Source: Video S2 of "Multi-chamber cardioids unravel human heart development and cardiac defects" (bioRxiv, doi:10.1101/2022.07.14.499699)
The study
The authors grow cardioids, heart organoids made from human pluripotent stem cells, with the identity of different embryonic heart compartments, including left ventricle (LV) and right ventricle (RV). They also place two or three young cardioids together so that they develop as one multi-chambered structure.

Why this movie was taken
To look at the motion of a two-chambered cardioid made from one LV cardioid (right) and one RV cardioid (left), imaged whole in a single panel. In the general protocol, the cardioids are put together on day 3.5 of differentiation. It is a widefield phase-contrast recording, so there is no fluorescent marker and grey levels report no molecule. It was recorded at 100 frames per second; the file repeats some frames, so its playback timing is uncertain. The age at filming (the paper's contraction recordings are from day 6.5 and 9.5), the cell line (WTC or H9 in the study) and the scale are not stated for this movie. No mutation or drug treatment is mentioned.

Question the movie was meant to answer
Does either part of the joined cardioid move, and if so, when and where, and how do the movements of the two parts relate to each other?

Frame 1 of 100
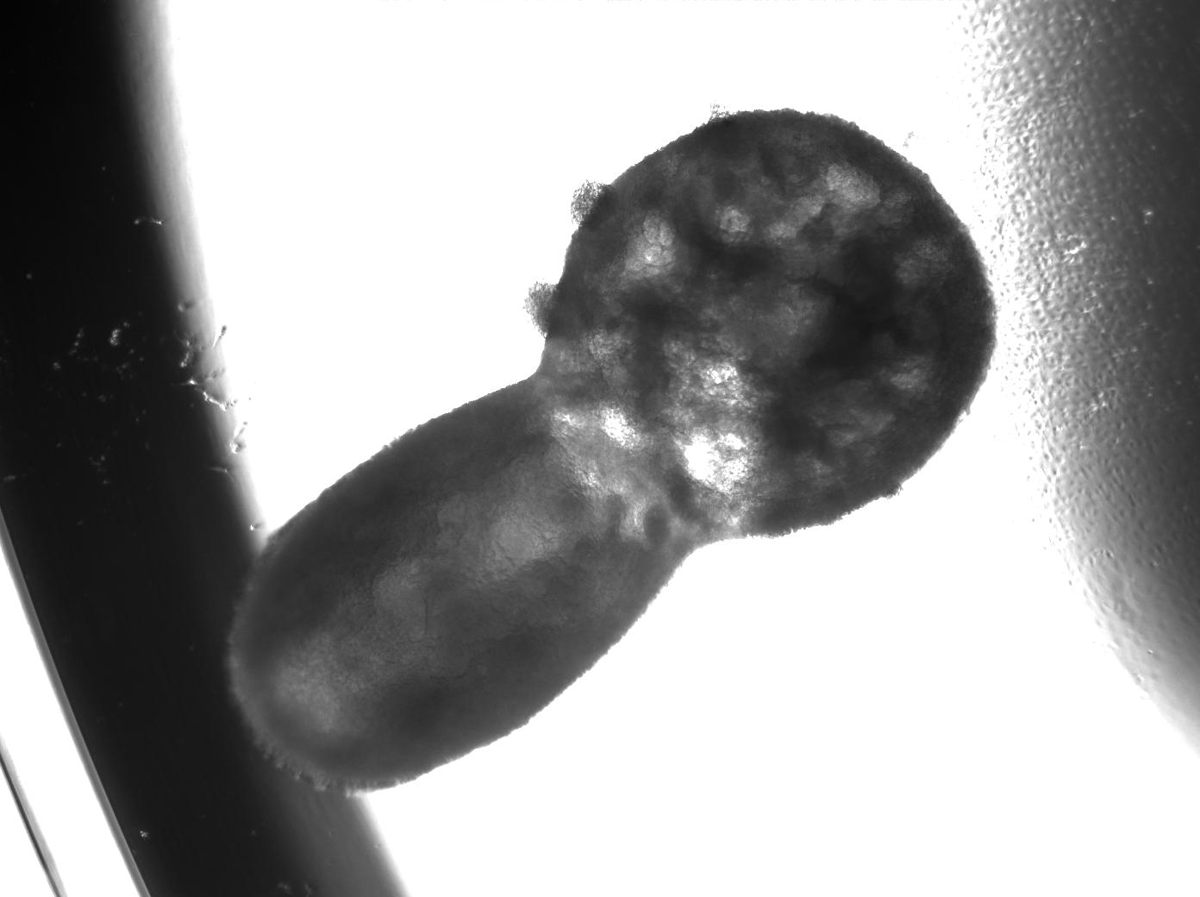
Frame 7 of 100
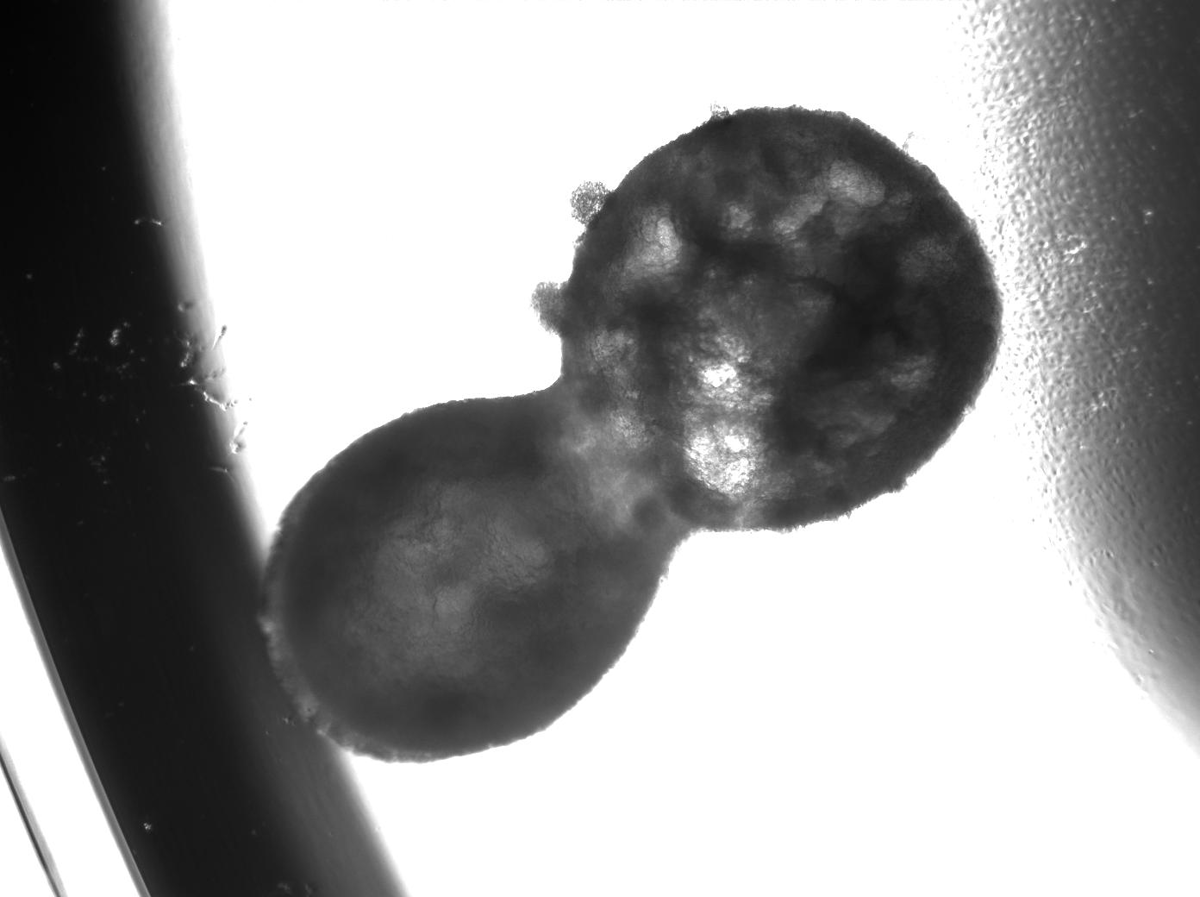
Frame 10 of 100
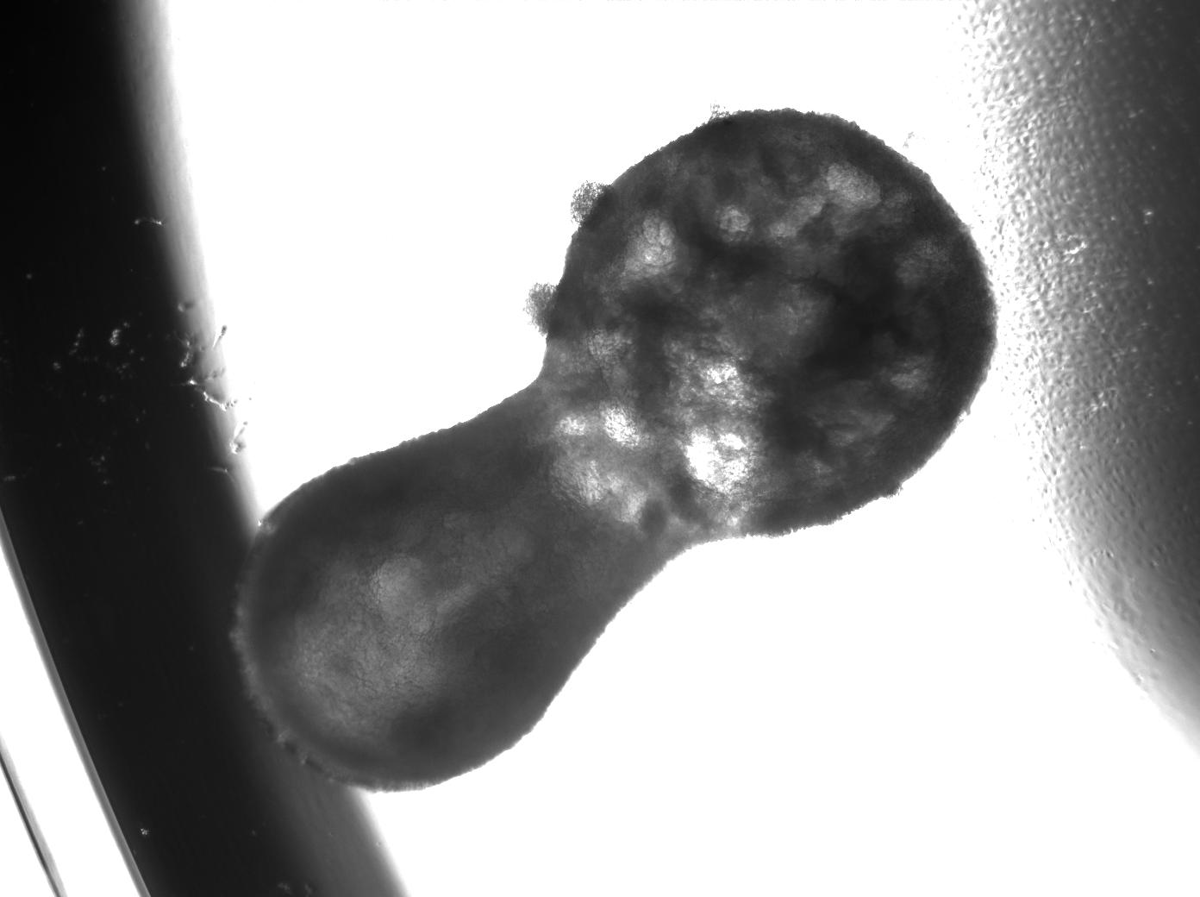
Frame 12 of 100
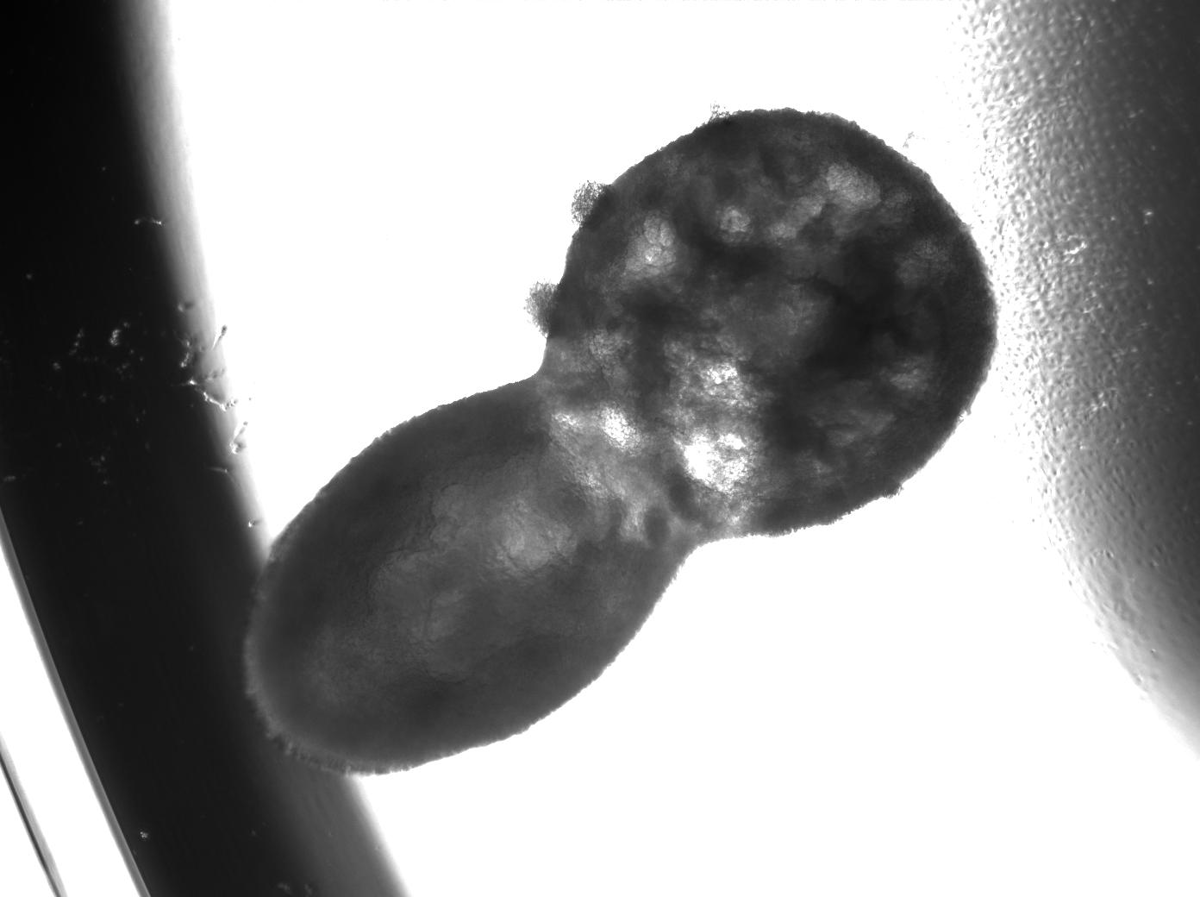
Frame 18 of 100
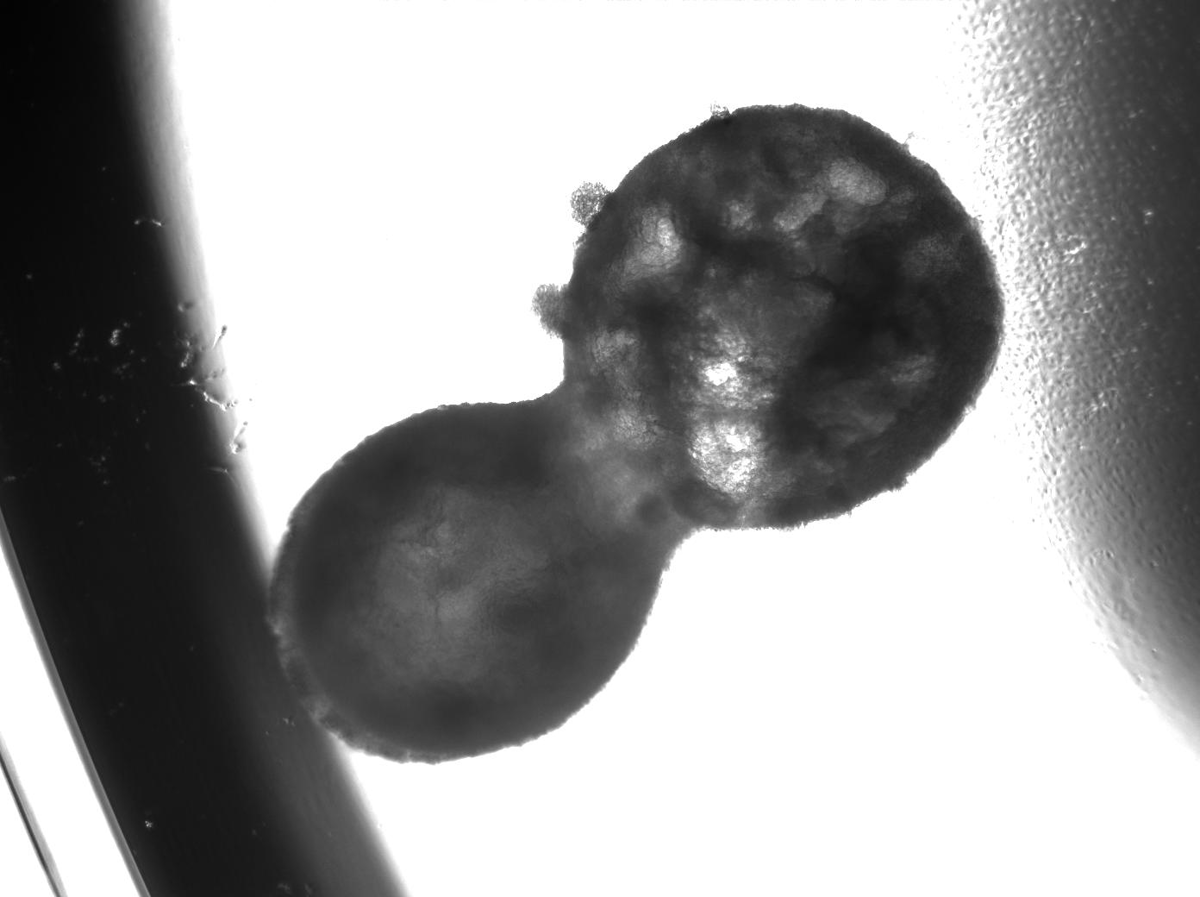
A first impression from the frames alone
RV squeezes like a peristaltic tube: the waist side reopens before the free end finishes contracting. Frames: a neck forms beside the waist (9-10), the RV becomes an even tube (11), then the tip tapers while the waist side widens (12), with the same direction in all seven beats. The pale centre moves to the tip and back. Established knowledge: early embryonic heart tubes show slow travelling contractions, while mature ventricular wall shortens nearly together. Inference: travel time across the RV is comparable to the local contraction time, and fluid is shuttled inside a closed cavity. Slow conduction is likely, but short contractions, a long path or regional differences in stiffness could give the same pattern.

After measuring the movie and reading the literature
Heart organoid chamber squeezes in a travelling wave
In all nine measured beats of one joined two-part human heart organoid, the right-ventricle part tightened first beside the junction and the tight ring then travelled towards the far end, so the junction side had reopened before the far side finished tightening.

What is untested comes first. This organoid has no calcium or voltage record, no fluid tracer and no stated age or frame time, and points in its wall could not be followed. The motion is therefore measured, but its cause is inferred. It is one organoid.

Embryonic hearts contract in travelling waves; later ventricular walls shorten almost together. Here, in nine of nine beats, a ring of narrowing starts in the RV beside the LV junction and moves towards the far end. It takes 3.82 +/- 0.05 frames of a 10.37-frame beat to cover 280 px. Each place stays narrow for only 2.0-2.5 frames, so travel outlasts local contraction and the waist reopens first. The file is not a loop. The order holds in nine of nine beats after correction for RV lengthening, and on each edge separately.

The estimated volume varies by about 10% and the pale centre moves out and back, which fits fluid shuttling in a closed sac. In nine of nine beats the wall at 0.65 of RV length is about 10% narrower than rest while the waist is about 5% wider. One squeezing neck with a passive remainder does not easily give that.

Several results limit the reading. The upper edge moves little distally (5.7 px against 22 px below). No clear dip was resolved in the last 30% of the RV, so the tip may be passive. The distal wall bulges before it narrows, which graded stiffness or contraction duration could also produce.

Slow conduction is plausible but about even odds. In the three-chamber calcium movie the signal crosses RV in 0.40 of a transient width in ten of ten beats, 5% of a beat, against 1.7 and 37% here. Specimen, chamber make-up and signal differ, so this is a lead: electromechanical delay could make the difference.

The paper reports coordinated beating, LV pacing and calcium spread between chambers, but plots no RV speed and reduces contraction to one number. The nearest paper opened describes peristaltic-like closure of the chick outflow tract, with a possibly passive distal part; heart-tube waves are long known. What is new is a measured case in a human RV organoid, subject to the unread Cell version. Calcium or voltage imaging along the RV with local width, plus lumen beads, would decide.

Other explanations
(1) Nearly simultaneous activation with graded stiffness, strength or contraction duration: distal wall bulges, then shortens later. For: 10% bulge at 340 px before narrowing; smaller distal narrowing (11% versus 15-18%). Against: linear timing and constant local duration need a tuned gradient. About 20%. Not excludable without calcium or voltage. (2) Passive displacement from a contracting neck alone. For: near-constant volume; no resolved dip near the tip. Against: about 10% narrowing below rest at 0.65 while the neck is wide, 9/9 beats. About 5% for the mid-wall; open for the last 30%. (3) Bending, elongation or out-of-plane rotation. For: upper and lower edges move unequally, so some axis movement is present. Against: both edges show the same order and it survives length normalisation. About 3%. (4) Aliasing by skipped beats could reverse the direction. Against: smooth order and leading LV-side movement; legend says LV paces RV. About 2%.

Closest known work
Nearest opened: PMC3402486, chick outflow tract closing proximally to distally in a peristaltic-like way; it warns that the distal part may only follow pressure, the same limit as here. Differs: in vivo, open tube, outflow tract. PMC9409458 (opened): review of travelling contractions in embryonic heart tubes and the peristalsis debate. PMC11035500 (opened): summary of the published cardioid paper; coordinated beating and calcium spread, no wave inside RV described. PMC8390749 (opened, keyword passages only): heart organoids, no hit for peristalsis. PMC12373395 (search opening only): gut organoid. What is left as new: the measured travelling contraction in a human RV organoid, blind-ended, with travel longer than local contraction. The published Cell 2023 paper was not found and not read.

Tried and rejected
File looping rejected (a check used a wrong crop and is void). Optical-flow tracking failed closure. Upper-edge half-widths against an averaged baseline showed little or no dip distally; a per-beat pre-contraction baseline did recover the ordered movement on both edges to 320 px, but weak on the upper one. Tip contour over the dark wall was inspected but not measured reliably. S3 outline tracking failed at most columns. The seven-beat count is low, and "to the free end" is narrowed to about 0.7 of RV length.

